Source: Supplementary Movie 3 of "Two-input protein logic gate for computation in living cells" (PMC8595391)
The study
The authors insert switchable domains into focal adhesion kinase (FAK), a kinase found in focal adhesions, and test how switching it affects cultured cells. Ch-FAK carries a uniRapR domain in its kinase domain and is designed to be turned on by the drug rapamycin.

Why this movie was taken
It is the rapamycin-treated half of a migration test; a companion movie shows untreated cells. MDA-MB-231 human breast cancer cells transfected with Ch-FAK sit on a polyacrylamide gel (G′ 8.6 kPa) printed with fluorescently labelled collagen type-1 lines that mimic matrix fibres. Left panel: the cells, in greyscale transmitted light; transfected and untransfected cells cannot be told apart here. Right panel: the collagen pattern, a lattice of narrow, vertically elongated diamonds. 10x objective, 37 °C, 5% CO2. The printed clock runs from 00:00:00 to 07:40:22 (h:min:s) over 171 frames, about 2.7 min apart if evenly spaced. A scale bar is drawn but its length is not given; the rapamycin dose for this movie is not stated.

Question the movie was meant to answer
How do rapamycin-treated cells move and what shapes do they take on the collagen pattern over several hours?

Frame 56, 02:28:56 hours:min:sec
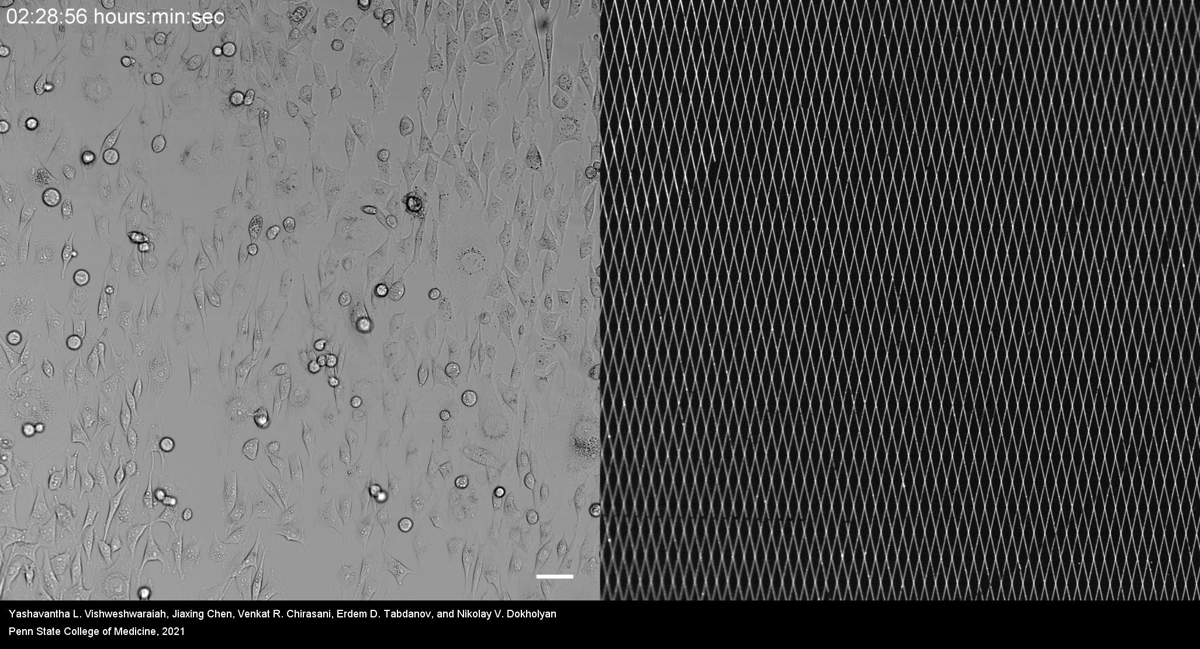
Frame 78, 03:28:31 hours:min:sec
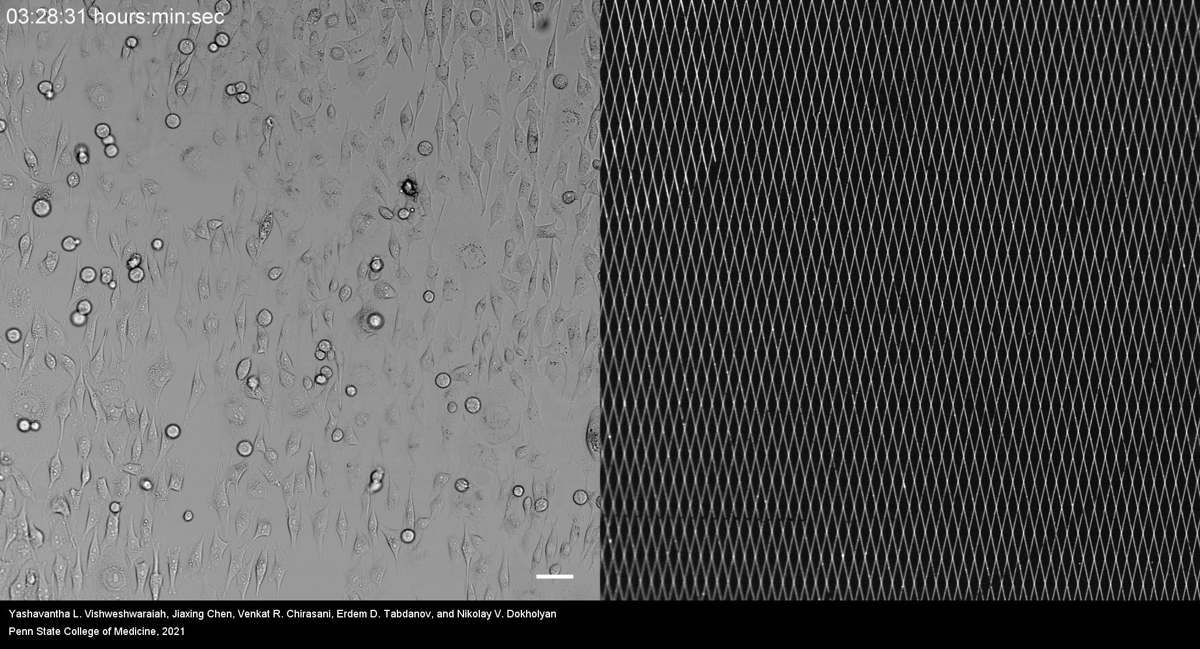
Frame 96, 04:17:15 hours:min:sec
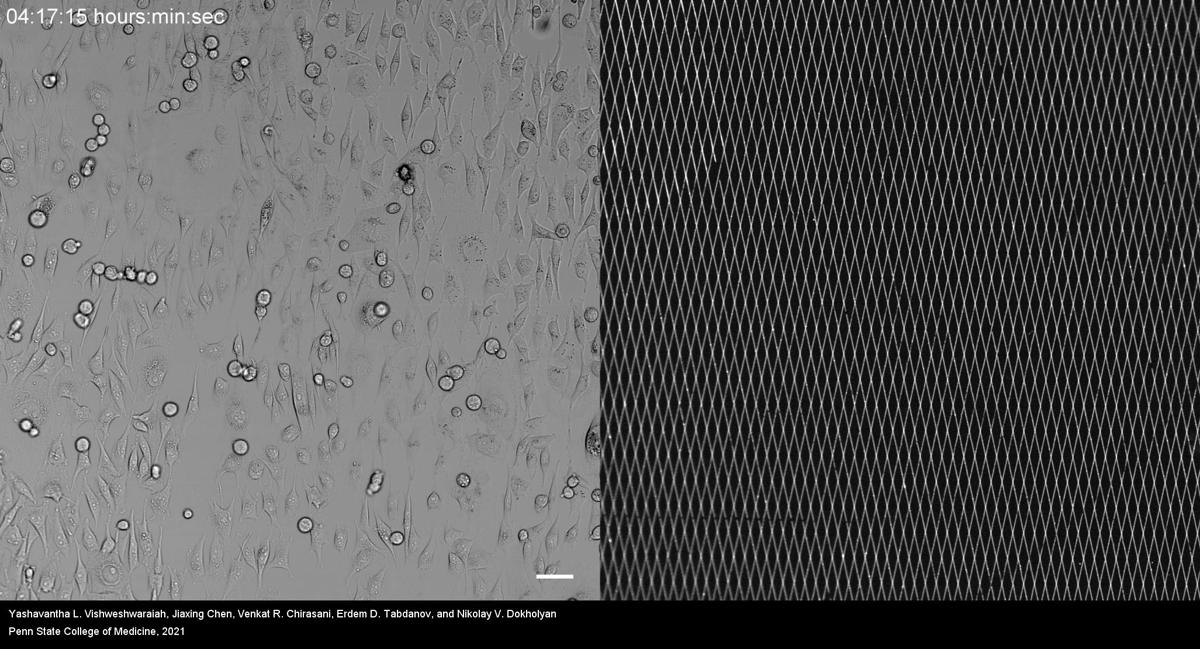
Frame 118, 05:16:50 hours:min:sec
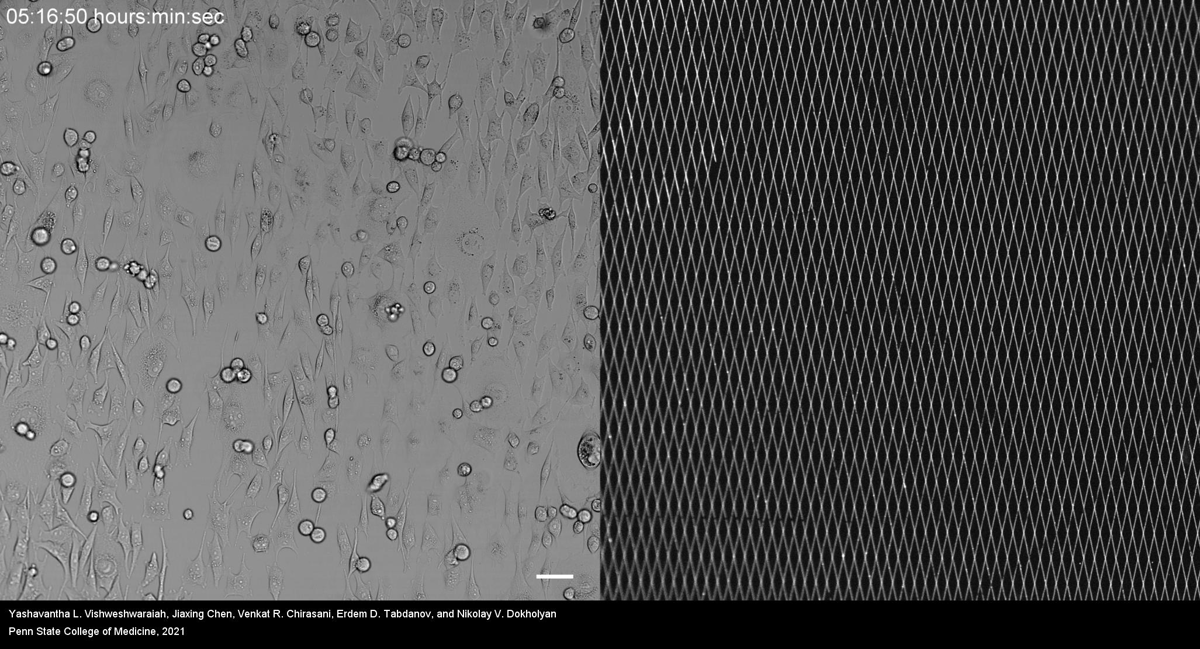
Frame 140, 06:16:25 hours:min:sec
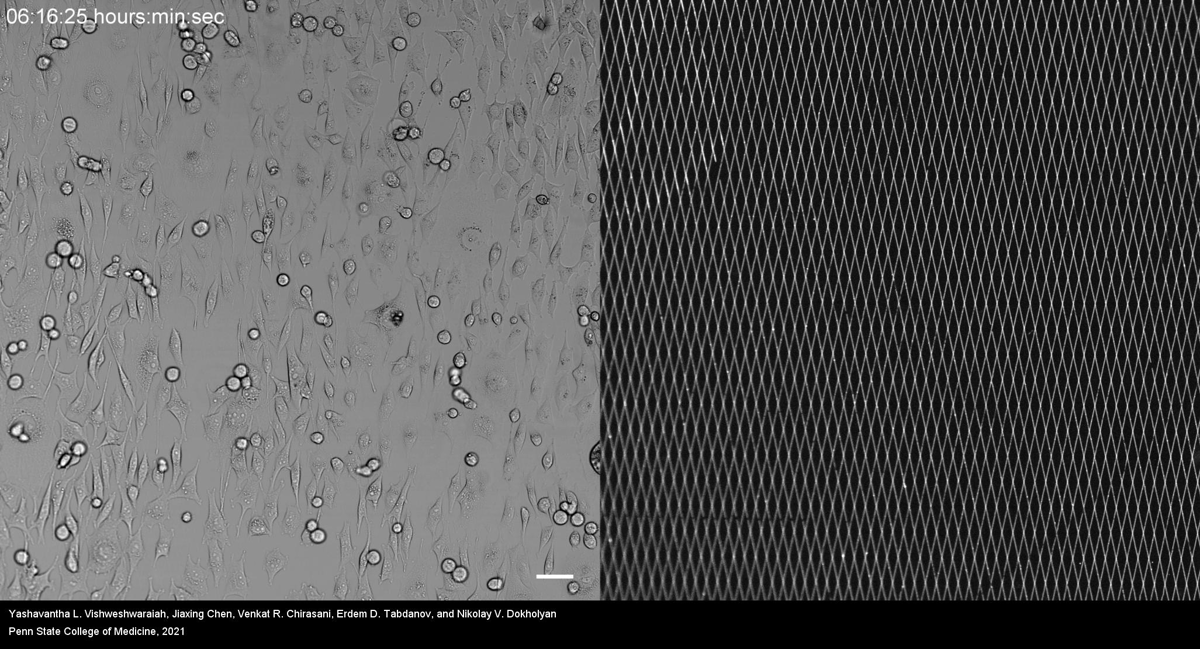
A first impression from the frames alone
A dead cell is transported steadily along the pattern axis for hours. Seen: the blebbed ball hardly moves from about 2:00 to 2:30. It then climbs the diamonds' long axis almost continuously until about 6:08, travelling well over one scale-bar length with little sideways shift. A small round cell contacts it from about 3:15 and travels with it. Over the same period the small round cell near mid-field and a large round cell at lower right barely move, so whole-field drift does not explain it. Inference: a corpse cannot crawl, so a living neighbour underneath or attached may be hauling it along its guided path. Directed transport of corpses by guided cancer cells would be worth documenting.

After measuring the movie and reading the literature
A dead cell rides on living neighbours
One breast cancer cell that appeared to die early in the movie was moved about 95 micrometres along the printed collagen pattern, probably stuck to a crawling live cell, while a second dead cell on a nearly stationary cell hardly moved.

First, what is missing. There is no death dye and no depth, and a host under the ball can be followed only in frames 92-108. Outside that window patch tracking is unusable or does not match. So transport of this one corpse is seen; its motor is inferred.

The observation itself holds. A flat, spread cell collapses into a blebbing ball within one frame at about 1:29 and condenses. After a slow period it moves 69 px up the pattern axis and 12 px sideways between frames 56 and 140, upward in 26 of 28 steps: about 95 um if the lattice repeat is 15 um. The collagen panel drifts less than 1 px vertically.

The count narrows the claim. I followed two cells that appear to die. The second blebs at frame 116 on top of a large flat cell and stays on it, shifting only about 10 px. So 1 of 2 travelled. Nor is far travel special to corpses: another round cell makes an equally straight 70 px trip. The first corpse also turns back by about 15 px after frame 145. The small round cell did not start the movement, since the ball had risen 22 px before close contact.

Living neighbours are the likeliest motor. In frames 92-108 a flat cell below-left of the ball moves 18 px against 18.9 px for the ball; 2 of 150 random boxes rise that far, though I chose the window after looking. Better visible cases support the principle: a round cell at the front of a live spindle cell in this movie, and two passengers on spread cells in the untreated movie. Their viability is unknown, one passenger later settled as if alive, and automatic coupling was weak in one case. A debris bead near the ball did not rise with it, which speaks against flow.

Riding without rapamycin means no FAK effect can be claimed. The paper does not report any of this in the text searched, Fig. 3 or Supplementary Figs 6 and 7.

The nearest opened paper shows zebrafish epithelial cells pushing apoptotic cells about; crawling amoebae dragging beads are also known. What is left is one cancer-cell corpse moved along a collagen lattice: a new case of a known kind. The practical lesson is that round objects in such fields can be passengers and should not be tracked as migrating cells.

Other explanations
Stage or gel drift: excluded. Local flow: about 5%. For: small and oval round cells in the same column also rise. Against: a debris bead just below the ball stays at y about 210-211 over frames 70-86 while the ball rises about 10 px, although the bead may be stuck to another cell; neighbouring patches do not share the motion. Small round cell tows it: about 5% as first cause, since 22 px of travel precede contact; it may contribute later. Ball is a live blebbing cell: about 10%; sudden blebbing, darkening and late ballooning speak for death, but there is no dye. Movement by pushing or by unseen neighbours' edges: cannot be separated from riding. Rapamycin or FAK effect: not supported; round passengers also ride untreated cells, and transfection cannot be seen.

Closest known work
Nearest: PMC13522565 (opened), zebrafish epithelial arms push apoptotic cells, moving them without corpse motility; it cites Hoijman et al. 2021 (not opened) as the discovery. Same: dead cells moved by living non-professional phagocytes. Differs: embryo, dedicated pushing arms. PMC6364505 (opened): crawling Dictyostelium drag 15 um beads by unspecific adhesion. Same: passive cell-sized cargo. Differs: beads, amoebae, no printed track. PMC6796833 (opened): live NIH3T3 cells engulf dead peers; no transport measured. Left as new: one cancer-cell corpse moved about 95 um along a collagen lattice. My search for carried dead cells on patterned lines found no match but was thin.

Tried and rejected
Went against my reading: patch tracking under the ball mismatched or unusable in frames 56-92 and 108-112; corpse 2 barely moved; the ball reversed late; automatic tracking of one untreated passenger coupled weakly to its host (rider -21, host -14 px, correlation 0.19), with unusable controls on bare gel; in that clump one of two round cells left the host and settled beside it, so it may have been alive; in the treated spindle-cell case the host patch moved only -47 px against -69 px for the rider, correlation 0.59. Rejected or discarded: whole-field drift; small cell as first motor; small-cell track after about frame 110, which jumped onto the ball; automatic bead track, too noisy, replaced by a gridded reading; population ranking, since only 6 of 41 round objects linked through.

